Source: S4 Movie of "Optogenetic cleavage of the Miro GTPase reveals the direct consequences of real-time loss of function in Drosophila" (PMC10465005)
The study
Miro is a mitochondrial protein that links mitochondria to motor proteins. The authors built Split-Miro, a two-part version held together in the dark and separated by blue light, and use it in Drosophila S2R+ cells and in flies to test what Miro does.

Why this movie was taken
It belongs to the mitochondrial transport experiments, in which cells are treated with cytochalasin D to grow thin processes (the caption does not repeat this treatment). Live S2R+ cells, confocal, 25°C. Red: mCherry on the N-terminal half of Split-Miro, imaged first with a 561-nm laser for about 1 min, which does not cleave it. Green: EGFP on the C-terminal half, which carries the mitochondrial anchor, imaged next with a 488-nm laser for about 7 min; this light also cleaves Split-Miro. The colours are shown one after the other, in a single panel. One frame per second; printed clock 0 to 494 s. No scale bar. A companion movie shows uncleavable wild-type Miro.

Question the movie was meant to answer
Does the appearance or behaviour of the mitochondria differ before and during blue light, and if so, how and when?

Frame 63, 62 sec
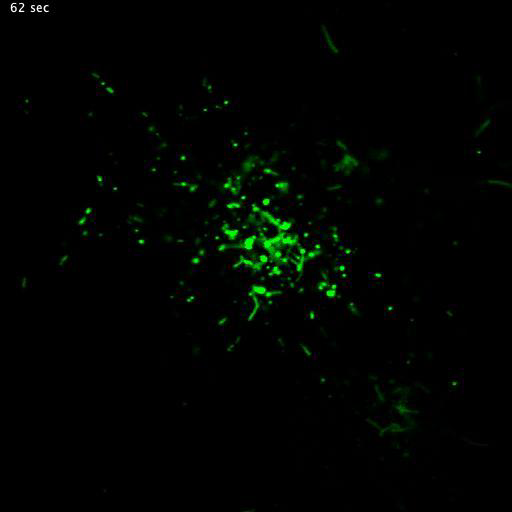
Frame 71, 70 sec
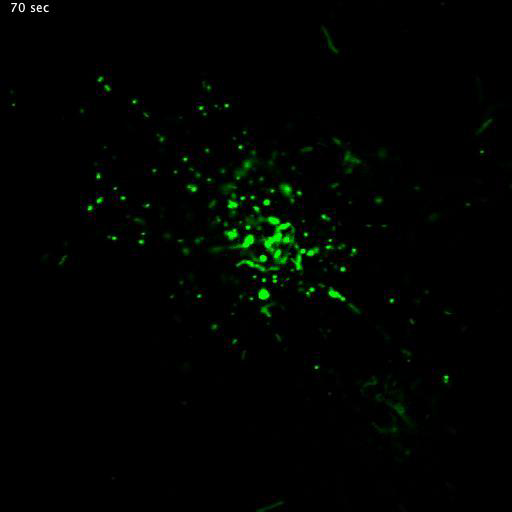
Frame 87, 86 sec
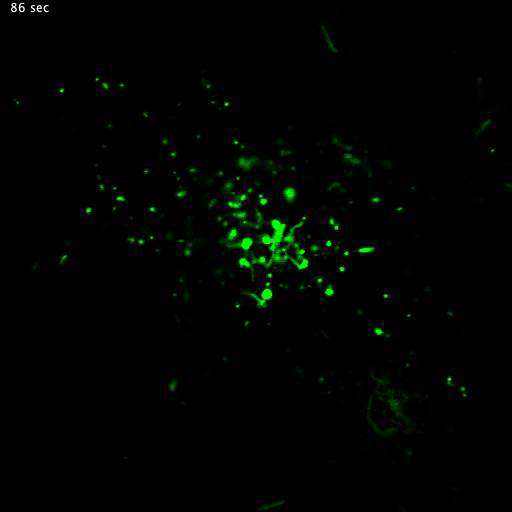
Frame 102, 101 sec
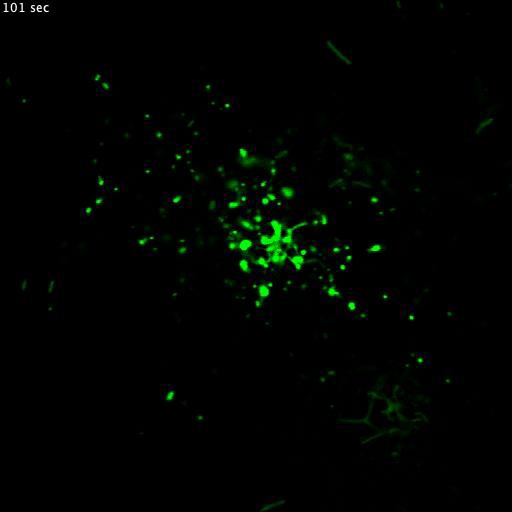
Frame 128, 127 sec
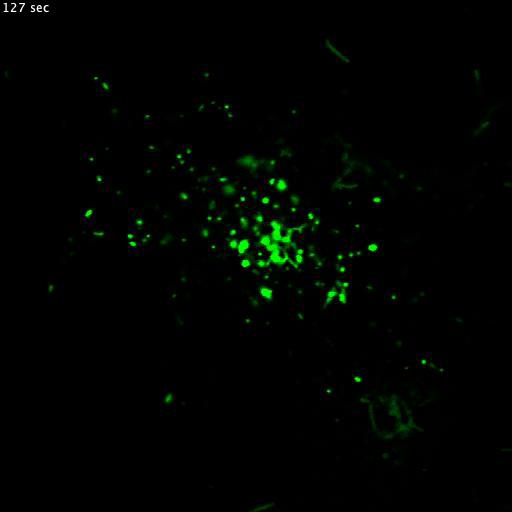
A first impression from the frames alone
Mitochondria round up within seconds of blue light, but transport declines only over minutes. Frames: the bent tubule below the centre is lumpy by about 65 s and a smooth sphere by 71 s, and the swollen mitochondrion at lower right rounds by about 75 s. The notes' segment counts show early blue-light motility similar to the mCherry minute, falling to about half only after 330 s. Established: Miro couples mitochondria to kinesin-1 and dynein through adaptors such as Milton/TRAK. Inference: Miro may hold tubules under tension moment by moment, while motors already engaged outlast it and mainly new or sustained runs need it. Rounding could instead make later runs harder, or a small pool of intact Miro could be enough for transport but not for shape. The marker switch at 62 s leaves no EGFP shape baseline.

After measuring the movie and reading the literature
Mitochondria retract before their transport slows
When light cuts the protein Miro off mitochondria in fly cells, the mitochondrial network starts to retract within seconds (clear in two of two cells of one movie), whereas in the one cell where transport could be followed, long runs stayed steady for about three minutes of blue light and then fell by about half.

Miro ties mitochondria to microtubule motors. Here a light-cleavable Miro is imaged in red for a minute, then in green with light that cleaves it. The first reader saw rounding in seconds and a transport decline only over minutes. What this needs most, shape and runs followed on the same organelles in many cells with a separate marker, cannot be done here: both were measurable together in one cell only. Comparison with the red minute also failed, because real red tracks look like shuffled ones.

Shape. Of two organelles named, one behaves as described: a branched clump becomes a near-perfect disc in about 8 s. The other stretches and shortens repeatedly. Across the cell body, rounding in the first 15-20 s is not separable from the uncleavable control, which has its own early dip; by 60-180 s it is (aspect ratio 1.52 against 1.70). Movie S3 shows the fast start better: in two of two cells, tubule length is down 8-19% at 4 s and 40-44% at 30 s. Retraction begins in seconds and is half complete in 20-25 s there.

Transport. In the processes of this cell, long-run time by minute is 0.070, 0.066, 0.067, then 0.040, 0.038, 0.018, 0.043. Late is 0.51 of early (0.35-0.74; 128 and 77 runs), stable over four tracking settings. The control drifts down too, by 9-27%; the fall relative to it is 0.55-0.65, and one of four intervals includes no difference. One late 30-s window recovers. Dimming does not explain the fall. It begins near clock 240 s, not 330 s.

So the order, shape first and transport later, is seen in one cell and agrees with the paper's averages. The cause is untested. The best account is the authors' own: a motor-stretched network recoils when its anchor is cut, while some mitochondria keep motors without it. Release takes seconds, so leftover Split-Miro is unlikely to explain a three-minute lag. Membrane potential stays flat while mitochondria round (S4 Fig), which argues against light damage. Collapse may also starve the processes, as the paper argues, and would look the same here.

The nearest paper is the source itself. It reports no motility change in minute one (S2I), reduction by minute seven (Fig 2F, G) and collapse within three minutes (Fig 3). Left as new is only the finer timing in three cells. Chronic Miro loss in mouse cells gives the same end state and some remaining runs, without timing. Interest is low to moderate.

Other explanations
(1) Transport falls because the collapse starves or alters the supply to the processes. FOR: shape changes first; paper shows process depletion (S3F) and says collapse contributes strongly. AGAINST: run fraction per organelle-second falls, not only the count. About 25%, not exclusive. 
(2) Transport starts to fall earlier but sparse runs hide it. FOR: wide 30-s intervals (about 0.03-0.12); paper's S2I is one average per minute. AGAINST: 0.070, 0.066, 0.067 for minutes 1-3. About 15%. 
(3) Blue-light damage or bleaching. FOR: the control also drifts down by 9-27% depending on settings. AGAINST: S5 does not collapse; dimming test unchanged; paper's S4 Fig shows flat membrane potential over 7 min in 7 wt-Miro and 7 Split-Miro cells while Split-Miro mitochondria round. Light dose and expression are not matched between movies. About 5% as main cause. 
(4) Marker switch at 62 s. No EGFP shape baseline; cannot explain progressive change in S3, shown from 1 s of EGFP imaging. Under 5%. 
(5) Ordinary shape fluctuation. Explains the lower-right organelle and could explain any single early event, including the clump, because S5 has an early dip and gains round objects too.

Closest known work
PMC10465005 (source, opened) is the nearest: same shape and motility effects, same control, same explanation, more cells. Left as new is only finer timing: retraction visible by 4-10 s in 2 cells, and transport in one cell steady for three minutes before halving. 
PMC5793800 (opened, passages): Miro1/2 double-knockout mouse cells have shorter, rounder, perinuclear mitochondria; TRAKs still localise and about 30% of microtubule-dependent runs persist. Same end state; chronic loss, no timing. 
Abstract only: PMC6798875 (Miro1 and calcium-induced shape transition, different trigger); PMC7782850 (metaxins essential and MIRO-1 accessory in worm kinesin transport); PMC10998583 (pulling force drives mitochondrial fission); PMC7478960 (Miro1/KIF5B tubulation).

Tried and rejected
First tracker (short runs) had a high shuffled null in S5 and a null equal to the signal in red S4 and in S3; replaced by a long-run criterion. Perimeter form factor computed but not used because clumps dominate it (which stopped with an error on S5; rewritten). Two-exponential fit of S3 lowers residuals only slightly (0.016 versus 0.021), so no separate fast phase is claimed. A sensitivity test returned nothing and was rerun in smaller form. Rejected: monotonic rounding of the lower-right organelle; onset at 330 s; my earlier wording that the control shows no decline, since it drifts down 9-27%.

